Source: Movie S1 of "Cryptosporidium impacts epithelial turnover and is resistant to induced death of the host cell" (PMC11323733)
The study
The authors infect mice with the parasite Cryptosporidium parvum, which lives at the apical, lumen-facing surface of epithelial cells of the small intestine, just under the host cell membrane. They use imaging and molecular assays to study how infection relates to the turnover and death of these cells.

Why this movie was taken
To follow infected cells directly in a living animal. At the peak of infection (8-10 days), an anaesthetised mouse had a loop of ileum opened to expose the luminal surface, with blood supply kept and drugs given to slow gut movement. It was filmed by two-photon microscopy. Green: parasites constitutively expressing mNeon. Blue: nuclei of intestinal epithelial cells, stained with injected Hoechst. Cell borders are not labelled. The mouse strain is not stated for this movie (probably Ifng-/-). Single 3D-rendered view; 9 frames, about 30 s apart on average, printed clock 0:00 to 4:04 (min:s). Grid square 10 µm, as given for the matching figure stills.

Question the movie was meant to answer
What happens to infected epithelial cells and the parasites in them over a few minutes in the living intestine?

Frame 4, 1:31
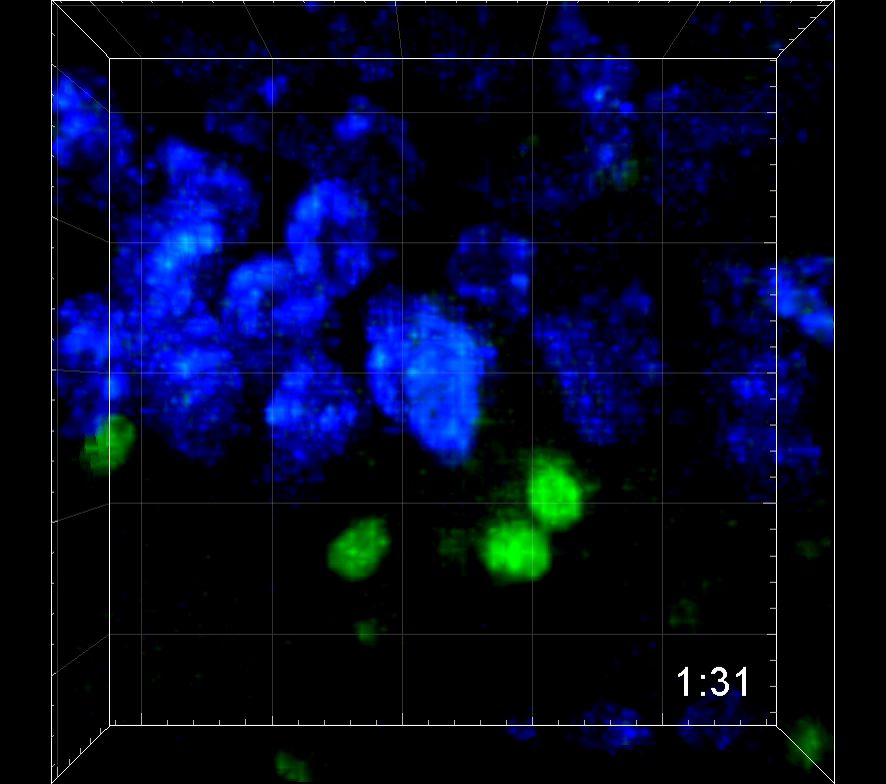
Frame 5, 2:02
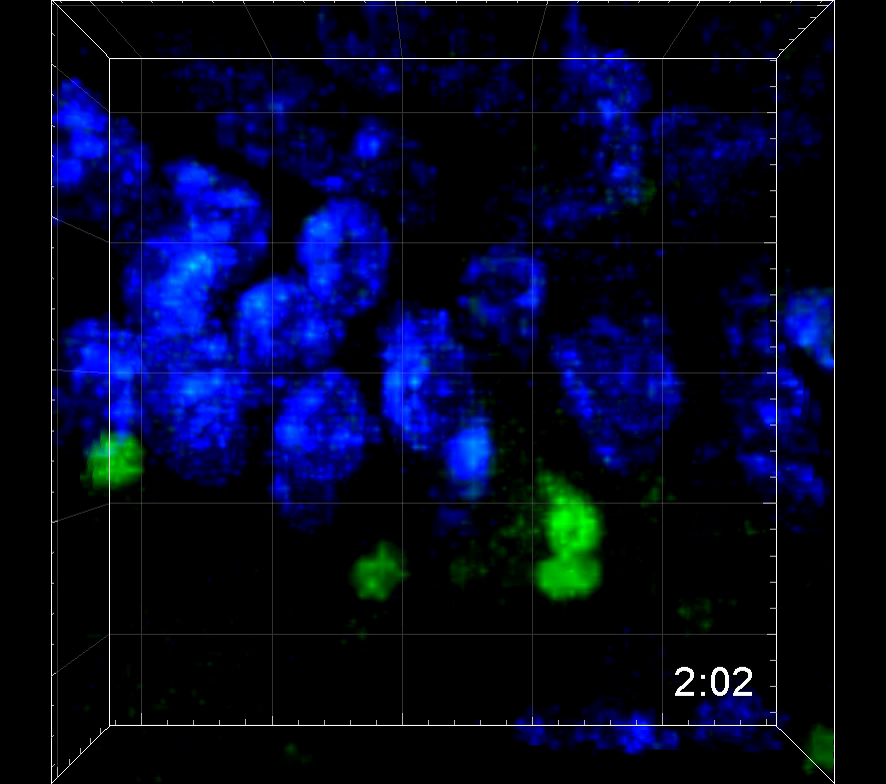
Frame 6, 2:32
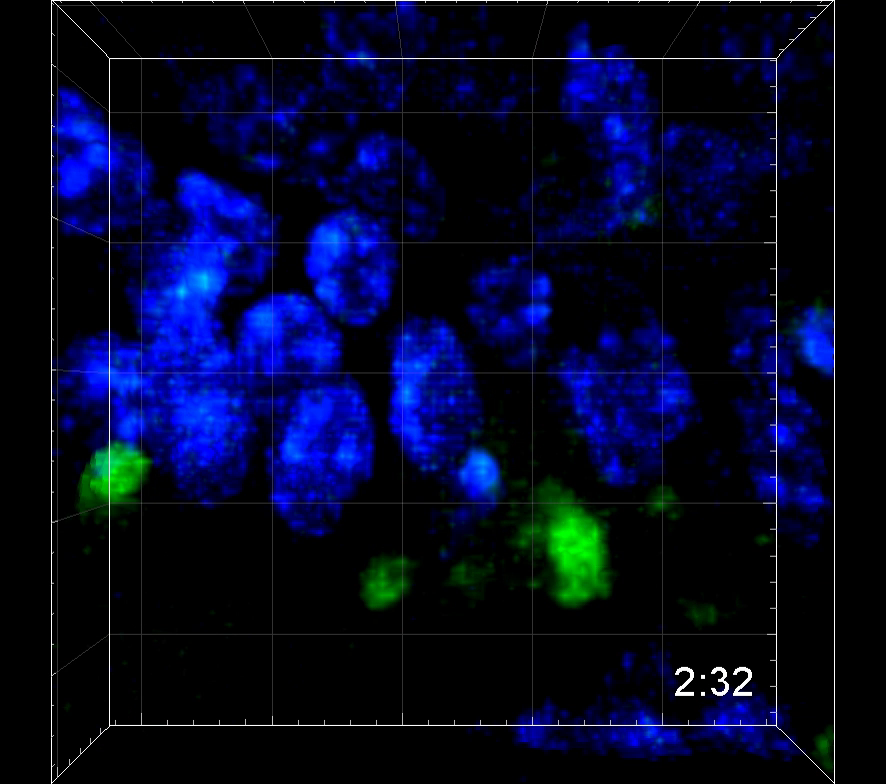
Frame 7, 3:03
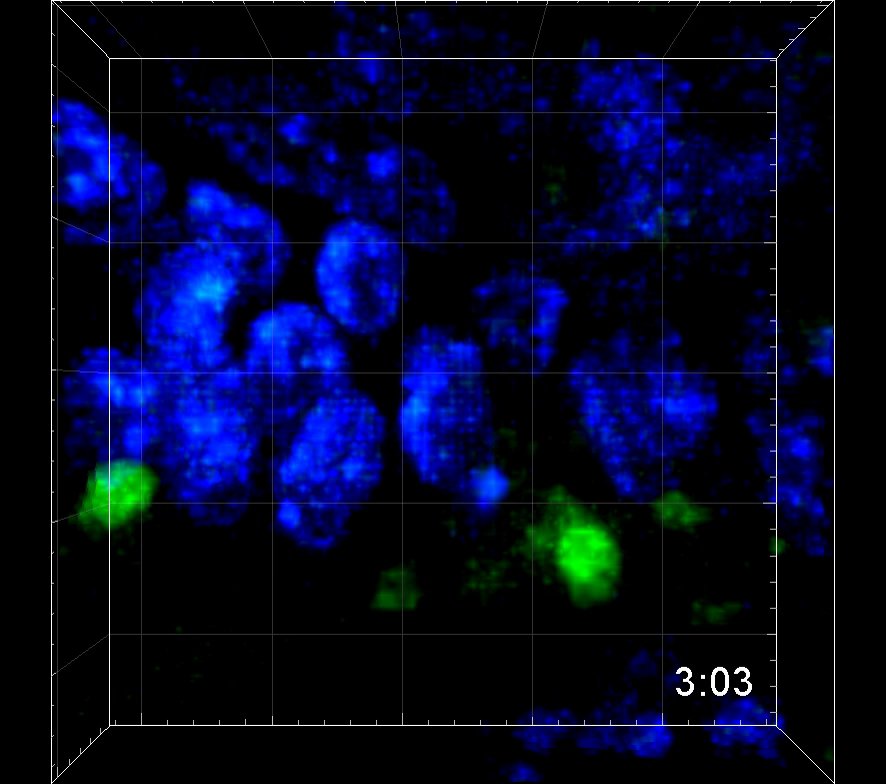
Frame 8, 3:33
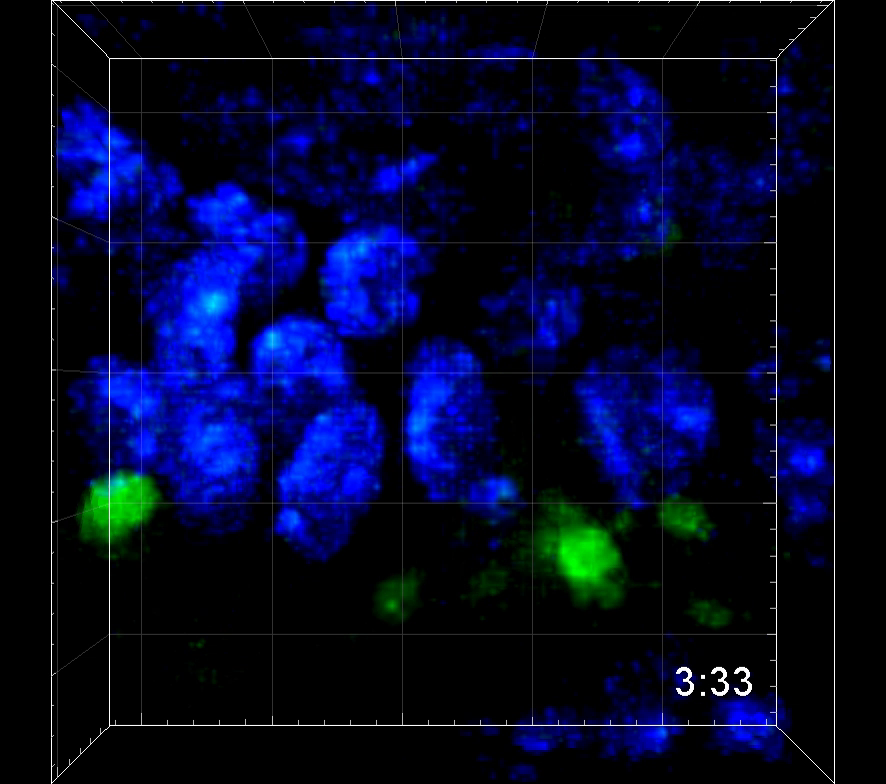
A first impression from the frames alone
A dim mNeon haze stays confined between remnant and parasite for over two minutes. Seen: patchy dim mNeon appears at 1:31, persists in every later frame and nearly bridges parasite and remnant at 4:04. Knowledge: a small free fluorescent protein in open fluid would spread over this distance in seconds. Inference: if real, the signal must be confined or particulate, such as mNeon leaked into one host cell's cytoplasm, parasite fragments or vacuole material. Its shape could then outline the infected cell and link this parasite to the collapsed nucleus, the host assignment that unlabelled borders leave open. Out-of-plane signal from the partner that fades is the main alternative.

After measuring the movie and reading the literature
Faint green halo beside a shed infected cell
In the one event filmed, as an infected gut cell is shed in a living mouse, a faint green haze grows over about two and a half minutes beside the nearest parasite, mostly on the side facing the shrinking nucleus, but the movie cannot show whether it is leaked parasite protein, debris, another parasite drifting into view or the dying cell's own glow.

The tests that would settle this cannot be run here: there are no raw slices, no membrane label, no bleaching and no second movie. All that follows rests on one event.

Cryptosporidium lives at the top of gut epithelial cells, and the movie follows one infected cell being shed. The first reader saw a dim green haze between the shrinking nucleus and the parasite left behind, and proposed parasite protein confined in one dying host cell.

A haze is there. On the side facing the nucleus it grows gradually at 2-4 µm from the parasite, from about 1-3 levels to 7-15, and steps up at 1:31 only close to the parasite. The remaining parasite exceeds 10 levels in 6 of 6 frames from 1:31; six other green bodies do so in 1 of 26 body-frames. That one exception, a dim body at right in the last frame, and halos up to 8.3 near the field edge count against a sharp contrast. From 3:33 the haze also lies on the far side of the parasite, so "confined between" is not confirmed.

Hoechst crosstalk is excluded by colour, and blur from the fading partner cannot start the step, since that parasite was at full signal. Two sources remain. One is material of the extruding cell. Its nucleus is the greenest for its blue in 8 of 9 frames, and green around it ranks in the top 3 of 35-54 nuclei in 9 of 9 frames. But both hold from the first frame, before the haze, which favours the cell's own fluorescence at least as much as a leak, and a second way of comparing the nucleus shows no excess in the last two frames. The other source is material drifting into view: parasites and nuclei enter and leave while the haze grows. Persistence does not prove confinement, because a continuing source could hold a gradient (inference).

The paper describes the cell and its parasite being extruded and does not comment on the haze in what I read, though its stills show faint green. It assigns to the shed cell the parasite that disappears, not the one that remains, against the reader's host assignment. The nearest mechanism I opened is parasite permeabilisation in Toxoplasma-infected cultured cells. What is left as new is a description, not a mechanism.

Verdict: observation partly confirmed, cause and confinement untested. Raw optical slices are the first test: a parasite body just above or below would refute leakage.

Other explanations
1. Out-of-plane or newly entering green material, exposed by axial drift (about 35%). For: bodies leave and enter during 1:01-2:32, and compact dim bodies appear at right; bodies near the field edge have halos up to 8.3, and the right body reaches 11.9 at 4:04; late haze lies on several sides. Against: the left fading and left-edge entering parasites stay at or below 4.4 and 2.9 in all frames measured. Depth itself is unmeasured.
2. Blur from the fading partner alone (about 5%). Against: 1-2 µm haze steps up at 1:31 while the partner is at full signal. It may contribute after 2:02, when the two bodies cannot be separated reliably.
3. Motion smear or rendering (about 5%). For: tissue moves 0.8-2.3 µm per frame. Against: drift is largest early, haze largest late.
4. Hoechst crosstalk (under 2%). Against: haze has almost no blue.
5. Leak with a continuing source and no wall: a subcase of the mNeon account. A steady source can hold a gradient, so persistence is not evidence of confinement (inference).

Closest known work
Nearest opened for mechanism: PMC2629126 (passages), Toxoplasma in IFNγ-induced cultured cells: vacuole rupture, parasite permeable to cytosolic protein markers about 20 min later, host necrosis about an hour after that. Same: loss of the parasite's barrier filmed live. Differs: other parasite, culture, marker entering rather than leaving, slower.
Nearest for the event: PMC11323733, the source (opened, passages and Methods): same extrusion, haze visible, no comment.
PMC9015140 (opened, passages): C. parvum live in culture, 30 min stacks; loss of fluorescence indistinguishable between egress and host death or lysis. No haze in the passages read.
PMC8687662 (opened, passages): MEDLE2 exported to host cytosol, but MEDLE2-mScarlet stayed with the parasite, so routine export of a folded fluorescent protein is an unlikely source.
PMC7812745 (opened, passages): enterocyte inflammasome restricts C. tyzzeri; no live imaging of extrusion in the passages read.
PMC3820262, PMC4441880: abstracts only.
What is left as new: only the description of a growing green haze beside one extruding infected cell; no mechanism. Seven searches found no report of it.

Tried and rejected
Mass balance: west-side haze sum rose about 0.1M while the pair's core fell from 1.27M to 0.41M; unusable, since the display is clipped and bodies leave the volume. Texture persistence: correlations 0.69-0.82 from 2:02 on, but the window includes the parasite's shoulder and the 1:31-2:02 alignment hit its limit; no test of confinement. Watershed of the pair ambiguous after 2:02. Hoechst crosstalk rejected on colour. Corrected from my first draft: the 2-4 µm haze does not step at 1:31; the right body's 11.9 is strongest to its upper left, so I no longer explain it away as the main haze; the nuclear excess is contradicted in part by a check.

